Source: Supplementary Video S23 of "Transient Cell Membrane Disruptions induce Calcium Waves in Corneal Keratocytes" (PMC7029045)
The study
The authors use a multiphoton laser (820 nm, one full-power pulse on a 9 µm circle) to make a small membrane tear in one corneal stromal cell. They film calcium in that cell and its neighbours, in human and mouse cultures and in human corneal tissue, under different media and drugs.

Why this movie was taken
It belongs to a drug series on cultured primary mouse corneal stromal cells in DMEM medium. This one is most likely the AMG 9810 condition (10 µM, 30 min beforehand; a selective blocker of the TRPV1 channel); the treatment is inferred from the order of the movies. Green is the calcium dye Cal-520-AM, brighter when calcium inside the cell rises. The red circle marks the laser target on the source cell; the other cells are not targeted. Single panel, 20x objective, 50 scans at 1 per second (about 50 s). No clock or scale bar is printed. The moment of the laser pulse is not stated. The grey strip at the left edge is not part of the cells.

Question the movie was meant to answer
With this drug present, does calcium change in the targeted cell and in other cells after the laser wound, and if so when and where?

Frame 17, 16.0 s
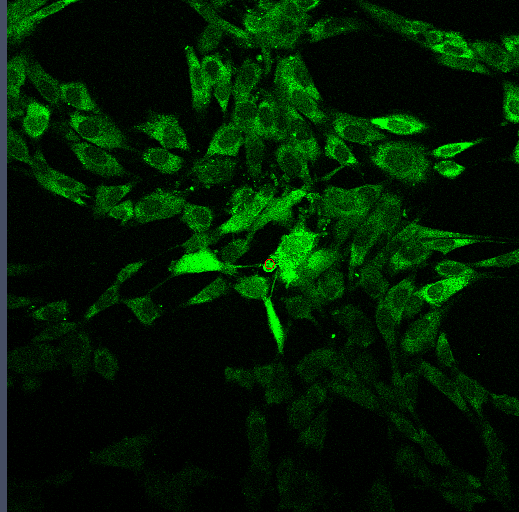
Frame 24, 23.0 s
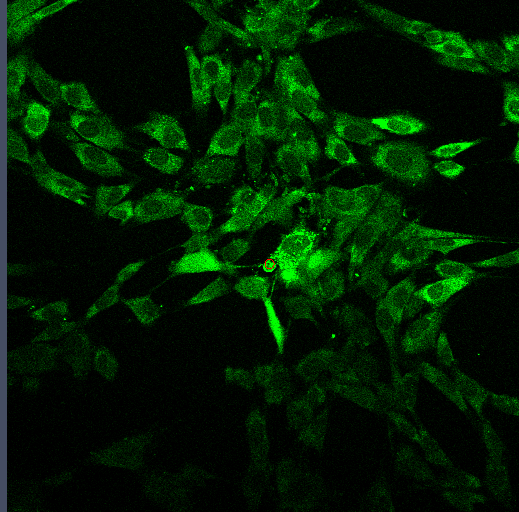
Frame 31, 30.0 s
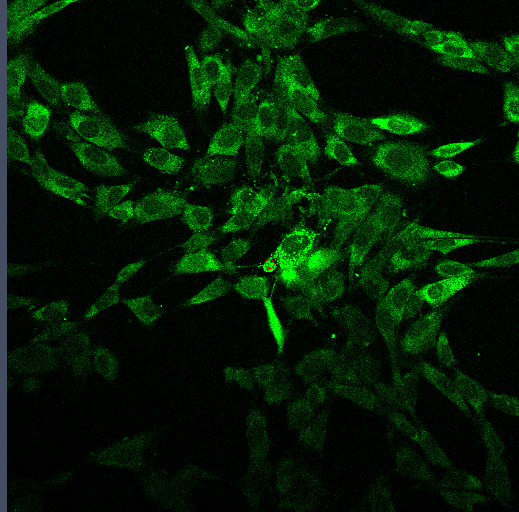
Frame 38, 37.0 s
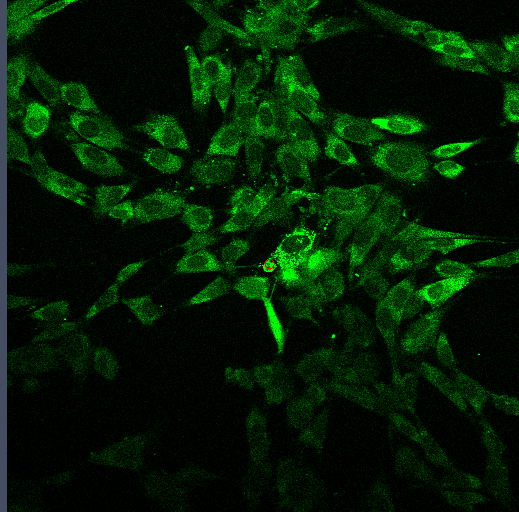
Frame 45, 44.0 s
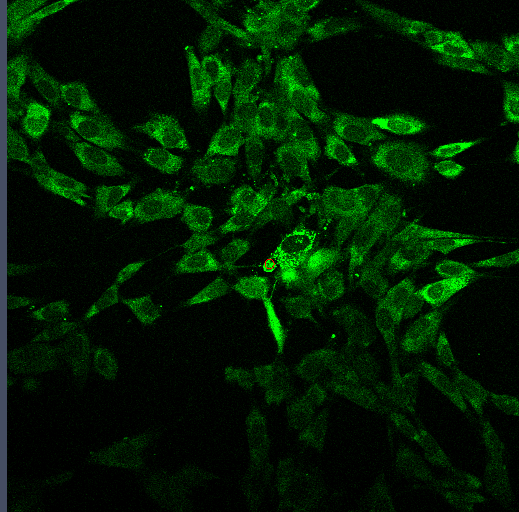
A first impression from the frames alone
Bright grains outlast the cytosolic signal, leaving a dark nucleus with a few bright internal spots. Seen: as the diffuse signal falls, round bright grains stand out all over the cytoplasm and barely dim, and in the last 15 s or so a few small bright spots lie within the dark nuclear oval. Quiet cells show no such strong grains. Established: AM dyes can enter organelles, and heavy calcium load can fill mitochondria and fragment them. Inference: the grains may be calcium-loaded, fragmented mitochondria or vesicles, and the nuclear spots may be organelles above or below it or in membrane folds. This suggests a wounded cell that has cleared its cytosol but still holds calcium in organelles.

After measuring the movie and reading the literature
Bright grains outlast a wounded cell's calcium flash
After a laser tears one cell's membrane and its calcium dye flashes, the diffuse glow fades to about its starting level while small fixed grains that were not visible beforehand stay bright; what the grains are, and why they stay bright, was not tested.

What could not be tested comes first: which organelle the grains are, whether they hold calcium, whether dye left through the tear, and their depth. No movie here has a marker, a calcium-insensitive dye or a z-stack.

What is seen is firm. The targeted mouse corneal cell whites out, then fades unevenly: the nucleus falls from saturation to 42 grey levels, against 48 before the wound, while bright grains stay near 225. The grains are fixed structures (split-half r 0.98) and no trace of their pattern is found in the one pre-wound frame (0.002 +/- 0.018 of late amplitude). The nuclear spots are real but appear by about frames 20-24, earlier than reported. The same picture appears in 3 of 3 scoreable DMEM targets: S23, undrugged S21 and AMTB-treated S24. It is therefore not peculiar to the TRPV1 blocker. Two other movies, S6 and S15, could not be scored.

Why the grains stand out is inference. One possibility is that organelles brighten. Unchanging bright spots over the nucleus should have clipped in 86-93% of pixels in frames 13-18, but 32-44% did. Against this, raw spot brightness never rises (229 to 201), the test covers 18 pixels of one cell, and spots could have moved while hidden. The other possibility is that the haze is lost. In S21 and calcium-free S7 the dimmest pixels end at 0.25 and 0.39 of rest, which clearance of calcium should not produce. In S23 and S24 (0.83, 0.80) the drop is marginal beside bystanders at 0.85-2.18. I favour organelle loading plus a variable loss of dye, at about 45%.

S7 cuts both ways. Its puncta already had 0.42 of late amplitude before the pulse, as if they did not need loading, yet its late relative contrast was the highest measured (0.65), so unmasking alone can give such a picture.

All 12 recovered bystanders had lower contrast than their own wounded cell, which points to the wound. A cruder threshold did not separate them everywhere.

Fragmented mitochondria cannot be claimed: their earlier shape was never visible, and ER is an equal candidate. Both are known to take up wound calcium. The paper measures neighbours only, and Fig. 8 shows an early, uniformly bright target. This is an unreported but ordinary detail. A mitochondrial or ER calcium reporter beside a calcium-insensitive cytosolic dye would decide it.

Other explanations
1. Organelles load calcium and the cytosol simply clears it, with little dye loss (close to the first reader's view). About 20% for S23. For: S23's nucleus ends near rest (44 against 48). Against: does not fit S21 (nucleus 85 to 25) or S7.
2. Pure unmasking of organelles that were always this bright, by loss of haze. About 15%. For: S7; falling raw spot brightness. Against: no pattern in frame 1 of S23 and S24 when the haze was only about 50, and the clipping test.
3. Shape or focus change bringing grains into the slice. About 13%. For: the tail patch rises from 86 to above 220 while the nucleus fades, and no z-stack exists; thinning could also lower the diffuse signal. Against: 3 of 3 DMEM targets behave alike; grains are fixed from about frame 22.
4. Repair vesicles, endocytosed membrane or photodamage autofluorescence. About 7%. For: bright beads at the laser circle. Against: grains cover the cytoplasm and come up over 10-30 s.
Noise or display artefact: excluded as the source of the pattern (split-half r 0.98), though clipping limits amplitudes.
Nuclear spots: organelles above, below or in folds of the nucleus fit the shared time course; location in depth is untested.

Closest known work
Nearest: PMC8090859 (opened), a commentary on injured muscle cells: ER takes up wound calcium through SERCA and injury-near mitochondria clear some. Same: single-cell membrane injury, then organelle calcium. Differs: ER-targeted sensor, muscle cells.
PMC13655164 (opened passages): laser-wounded C. elegans epidermis, rapid mitochondrial calcium uptake, mainly MCU; mitochondrial sensor, worm skin.
PMC7044169 (opened passages): wounding fragments mitochondria, within seconds locally and over 5-10 min around; structural marker.
PMC9712903 (review, opened passages): wound calcium loads and fragments mitochondria, mammalian cells included.
PMC4197445 (opened passages): esterified cytosolic dye leaks from cut Dictyostelium, ending in 3.5 s; no retained-organelle dye shown, and much faster than the fade here.
PMC7895973 and PMC6639303, opened passages: wound calcium by GCaMP6s or Fluo-4, cytosolic.
Left as new: only the description of this grain pattern with Cal-520 in wounded mouse corneal stromal cells. None of nine title-and-abstract searches found it.

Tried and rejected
Grains equally bright before the pulse at the same positions: rejected in S23 and S24; in S21 a faint trace (0.075) was there. Drift and noise: rejected. Specific to AMG 9810: rejected (S21, S24). Result of any large calcium rise: weakened, not rejected; 8 recovered bystanders have contrast 0.06-0.26 against 0.33-0.57 in 3 targets, and bystander texture is partly pre-existing in S23 (frame-1 r 0.39-0.61).
Measurement against: a fixed high-pass threshold did not separate targets everywhere. In S23 a bright bystander scored 0.195 against 0.150 for the target region, and in S24 bystanders reached 0.125 against 0.075. It depends on brightness and cell edges, so I replaced it with split-half contrast relative to the mean, a choice made after seeing it. Not run: thapsigargin, ryanodine and BAPTA movies (five-movie limit). PMC5949579 unavailable.

